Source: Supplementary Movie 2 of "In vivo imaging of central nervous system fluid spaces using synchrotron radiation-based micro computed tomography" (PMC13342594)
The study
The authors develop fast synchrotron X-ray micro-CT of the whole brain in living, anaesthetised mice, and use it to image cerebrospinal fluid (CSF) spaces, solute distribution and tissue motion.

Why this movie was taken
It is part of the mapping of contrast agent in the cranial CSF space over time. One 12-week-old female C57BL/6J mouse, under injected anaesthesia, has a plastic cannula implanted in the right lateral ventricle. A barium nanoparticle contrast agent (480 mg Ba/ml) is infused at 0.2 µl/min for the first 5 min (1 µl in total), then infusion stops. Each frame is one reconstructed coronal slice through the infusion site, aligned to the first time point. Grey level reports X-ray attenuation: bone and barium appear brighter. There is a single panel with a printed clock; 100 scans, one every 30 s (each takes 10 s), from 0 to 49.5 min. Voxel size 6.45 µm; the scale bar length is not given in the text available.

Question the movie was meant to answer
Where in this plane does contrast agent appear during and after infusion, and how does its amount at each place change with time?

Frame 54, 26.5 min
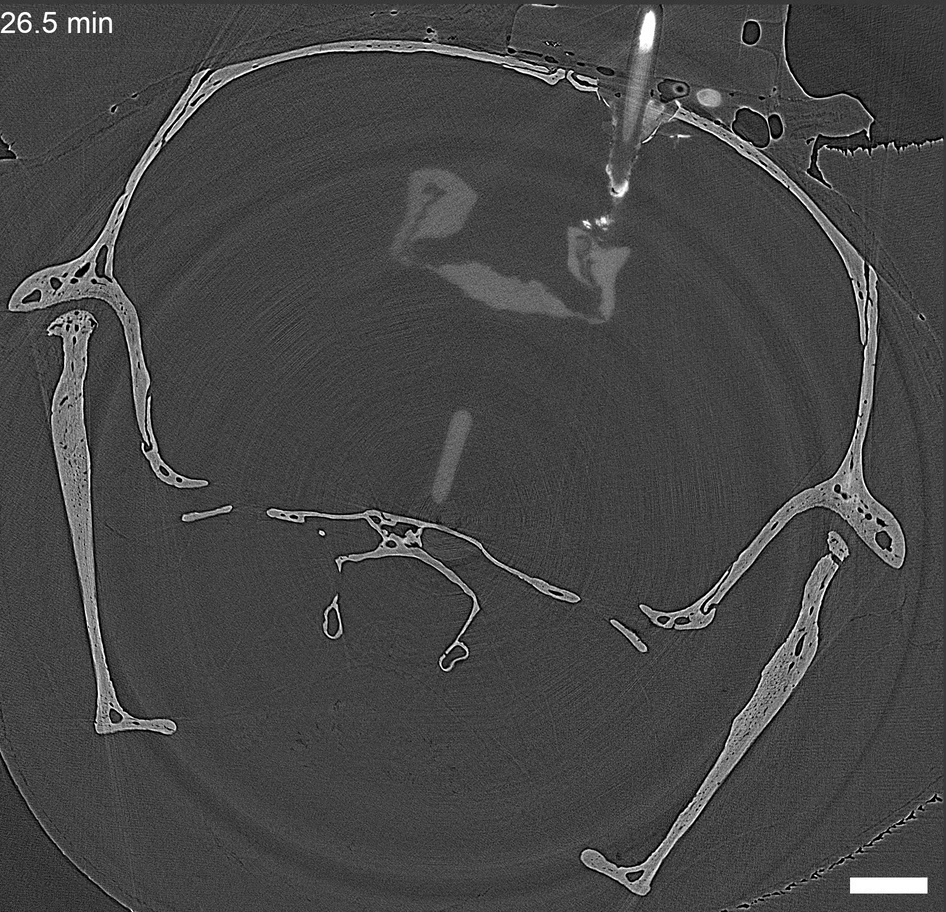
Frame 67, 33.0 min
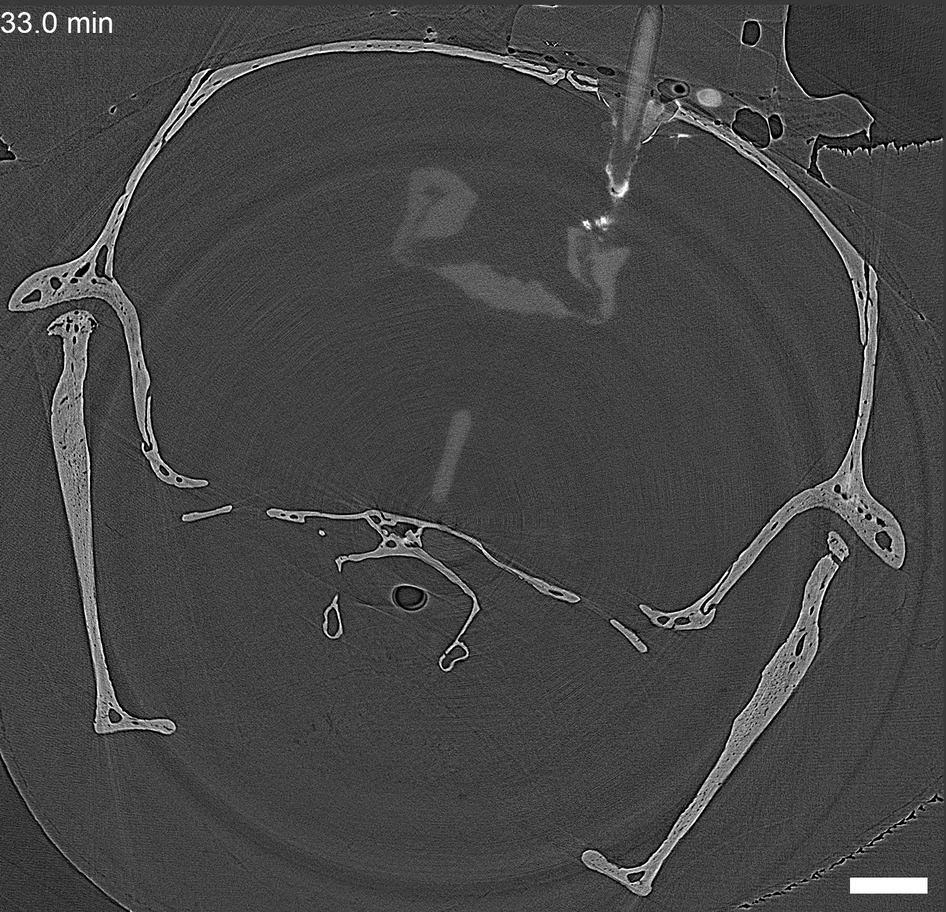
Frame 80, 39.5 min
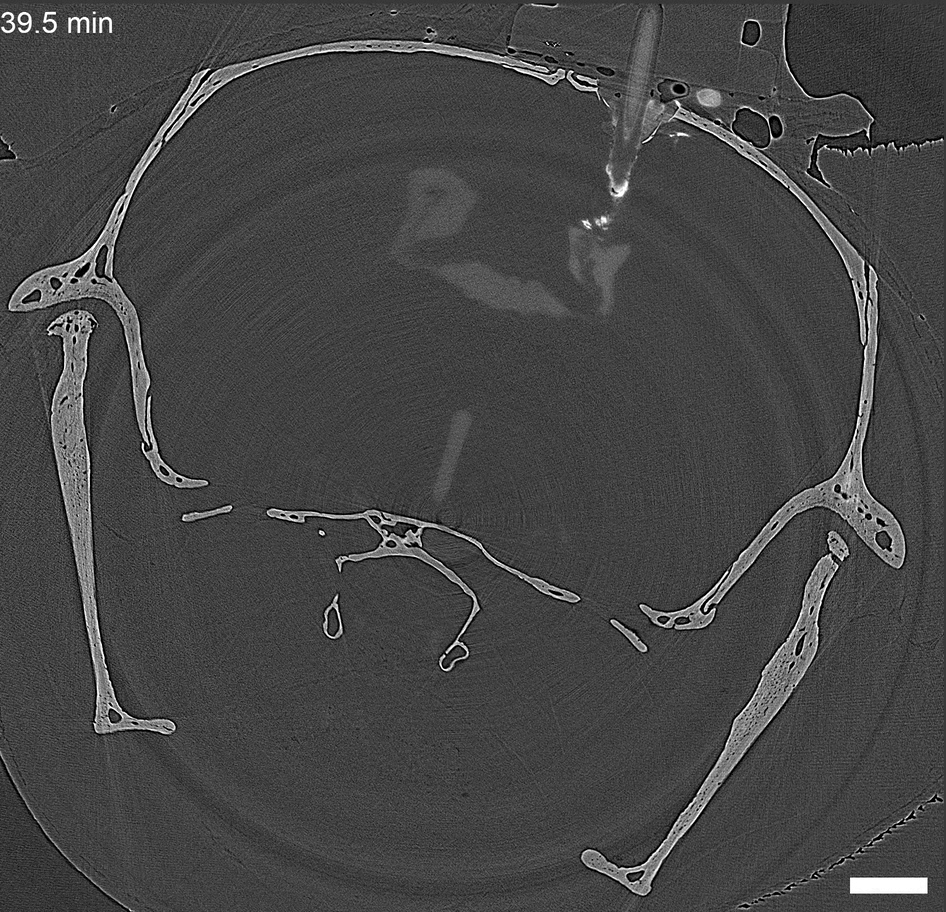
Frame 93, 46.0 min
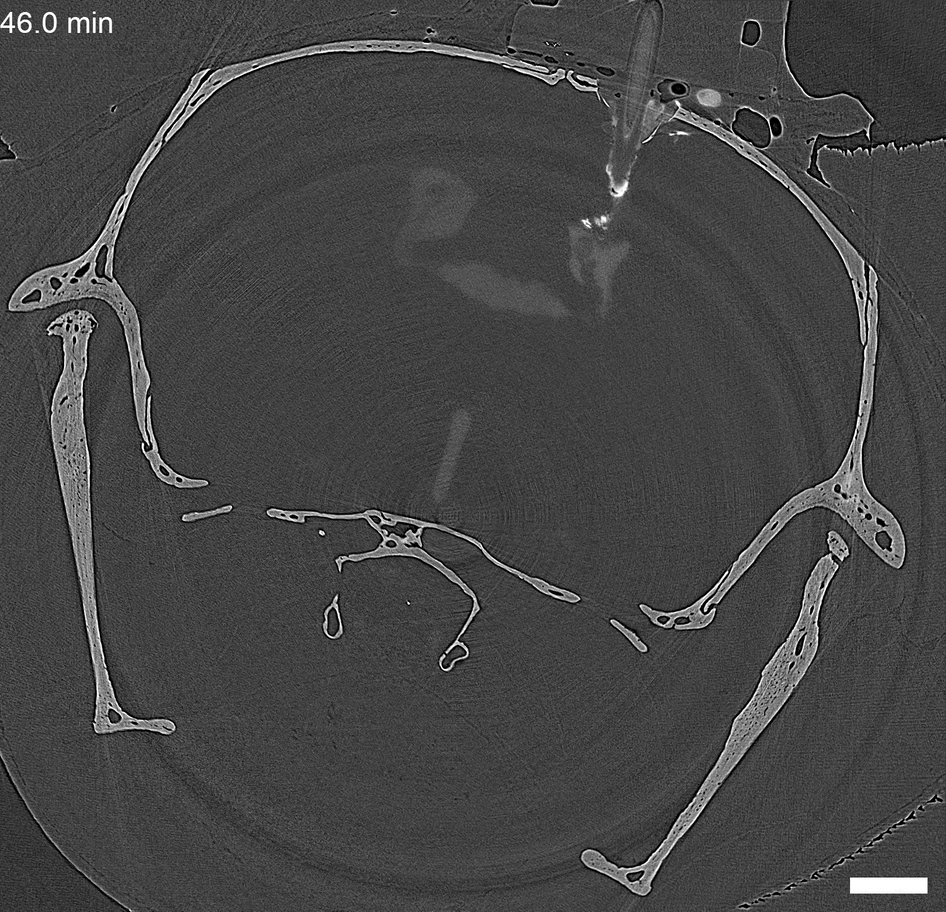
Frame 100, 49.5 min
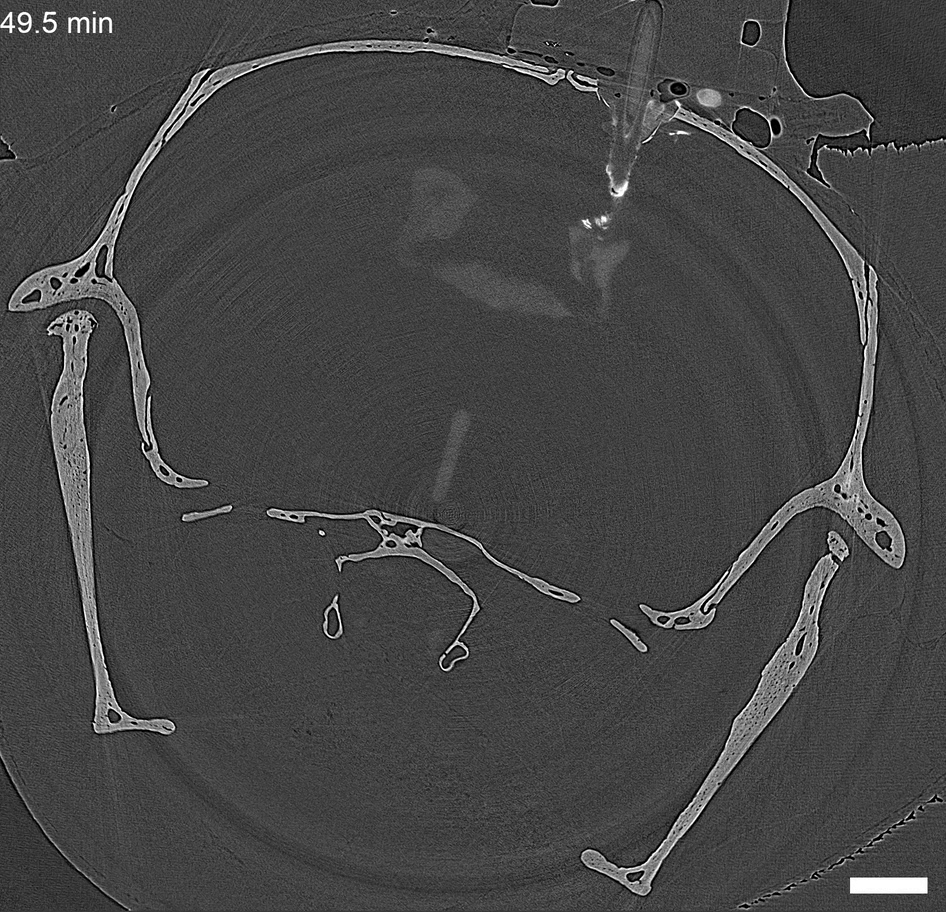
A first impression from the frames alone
The link to the midline disappears just as the presumed choroid plexus changes shape. Frames: from about 34 to 36 min the far inclusion changes from a thin stalk with curled end to a broader bar. By 39.5–42 min the injected side's link fades almost to brain level while both chambers it joins stay visible. Inference: as the ventricles lose volume, plexus or fimbria may settle into and close narrow CSF passages, reducing exchange between chambers. A slit thinner than the effective resolution would also fade fastest through partial volume.

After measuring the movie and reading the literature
Passage from one brain ventricle narrows during imaging
In one slice of one anaesthetised mouse, the infused brain ventricle narrowed late in the recording and its thin fluid link to the midline faded far more than falling contrast explains, while the plexus in the opposite ventricle made a separate, reversible movement; the cause, and any effect on fluid exchange, are untested.

What could not be tested comes first: the movie is one plane of one mouse, with no neighbouring slices and no vital signs. Closure in 3D, its cause and its effect on exchange are open.

The first reader saw the thin link beside the infused ventricle vanish as the opposite plexus changed shape, and suggested that tissue was closing the passage.

The link change is real in this slice, for 1 of 2 links. Divided by the contrast of the chamber it joins, it stays near 0.6 until frame 68 and falls to 0.2-0.25 by frames 81-86, with a last reading of 0.38. Falling contrast alone predicts 0.64 +/- 0.15 against 0.26 observed; the other link keeps its relative contrast. Only the ventricle-side half reaches zero width; the midline-side half keeps a faint line. "Narrowed" is safe, "closed" is not.

One of three measured chambers shrinks. The infused ventricle's lower limb thins from 168 to 114 um as the lateral wall moves in; the others keep their area within scatter. The skull is stable, but brain tilt remains possible (8 um debris shift).

The plexus change is real but separate. A dark bar appears within one scan at frame 72, largely retracts by 77-80 and returns at 83-85. It lies in the other ventricle and reverses while the link stays faint. The authors report similar slow plexus motion in another mouse.

Evidence on exchange is mixed. Tracer loss in the main region of the infused ventricle drops from 5.1 to 1.3% per min at frame 66, and the ratio to the midline rises from 1.37 to 1.80. Against this, a second region in that ventricle does not slow, the other two chambers slow as well, the break comes before most of the link loss, and the three rates are close again by frames 89-100. Fig 4c shows both right-ventricle curves flattening near 33 min, by eye.

The driver is unknown. Candidates are declining physiology (air-like lumens between frames 57 and 67; post-death shrinkage in the paper), backflow up the cannula (fastest earlier), local swelling, or ordinary contraction: in Movie 6 the left ventricle section shrinks 20%.

The nearest paper opened is the source. It reports contraction and plexus motion in other animals, not this event. What is left as new is one narrowing in one mouse, worth checking in the deposited volumes.

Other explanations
Is it real? (1) Constant slit fading by partial volume: against, simulation 0.64 versus 0.26 and the opposite link persists; about 5%. (2) Brain tilt or through-plane motion: skull is stable and opposite chambers keep their area, but debris at the cannula tip shifts 0.6 px (8 um) after about frame 78 and no neighbouring slices exist; about 15%.
If real, what drives it? All untested, shares inferred. (3) Declining physiology or peri-mortem contraction, about 35%: for, intermittent air-like lumens between frames 57 and 67, raised scalp motion near frames 50-56 and 63-67, slowing of decay in all three chambers, and the paper's post-death shrinkage and plexus motion; against, 2 of 3 chambers do not shrink; lumens may be swallowing. (4) Backflow up the cannula, about 25%: for, stated by the authors and the front still moves from frame 67 to 98; against, fastest around frames 46-54, before most narrowing; volume not measured. (5) Swelling along the cannula track, about 20%: fits one-sided wall motion and debris shift. (6) Other, including ordinary contraction during long recordings as in Movie 6, about 20%. Cannula streaks are strong before about frame 54 and much weaker later, so early values are not used for the claim.

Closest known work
Nearest opened: the source, PMC13342594. Same: technique, ventricular contraction (infused side 24% after death), slow plexus motion (median 27 um left, 3 um right). Left as new: in Mouse63, one-sided narrowing with loss of 1 of 2 links in one plane during a recording presented as in vivo. PMC12224956 (opened by keyword only): mouse ventricular infusion and clearance; the one passage returned reports diffusion no more pronounced on the infused side; nothing on passage narrowing. PMC12635516, PMC10754961 (not opened, search text only): foramen of Monro occlusion isolating or enlarging ventricles in patients; chronic or congenital, not minute-scale in a mouse.

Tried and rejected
First normalisation used a wrong midline region and gave unusable maps, fixed in a check. The third-ventricle slot regions gave no usable signal; no slot claim. The medial-arm region of the infused ventricle did not show the slowing. Automatic tracking of the cannula front failed on the horizontal limb; the pictures in a check are used there. Motion ratios in Movies 1 and 2 did not settle whether the animal was alive, and the Movie 1 plexus-motion measure was not a clear positive control. Sagittal and horizontal areas in Movie 6 jump from segmentation failures; only the coronal area is used. Plexus settling into the link was rejected on side and reversibility.

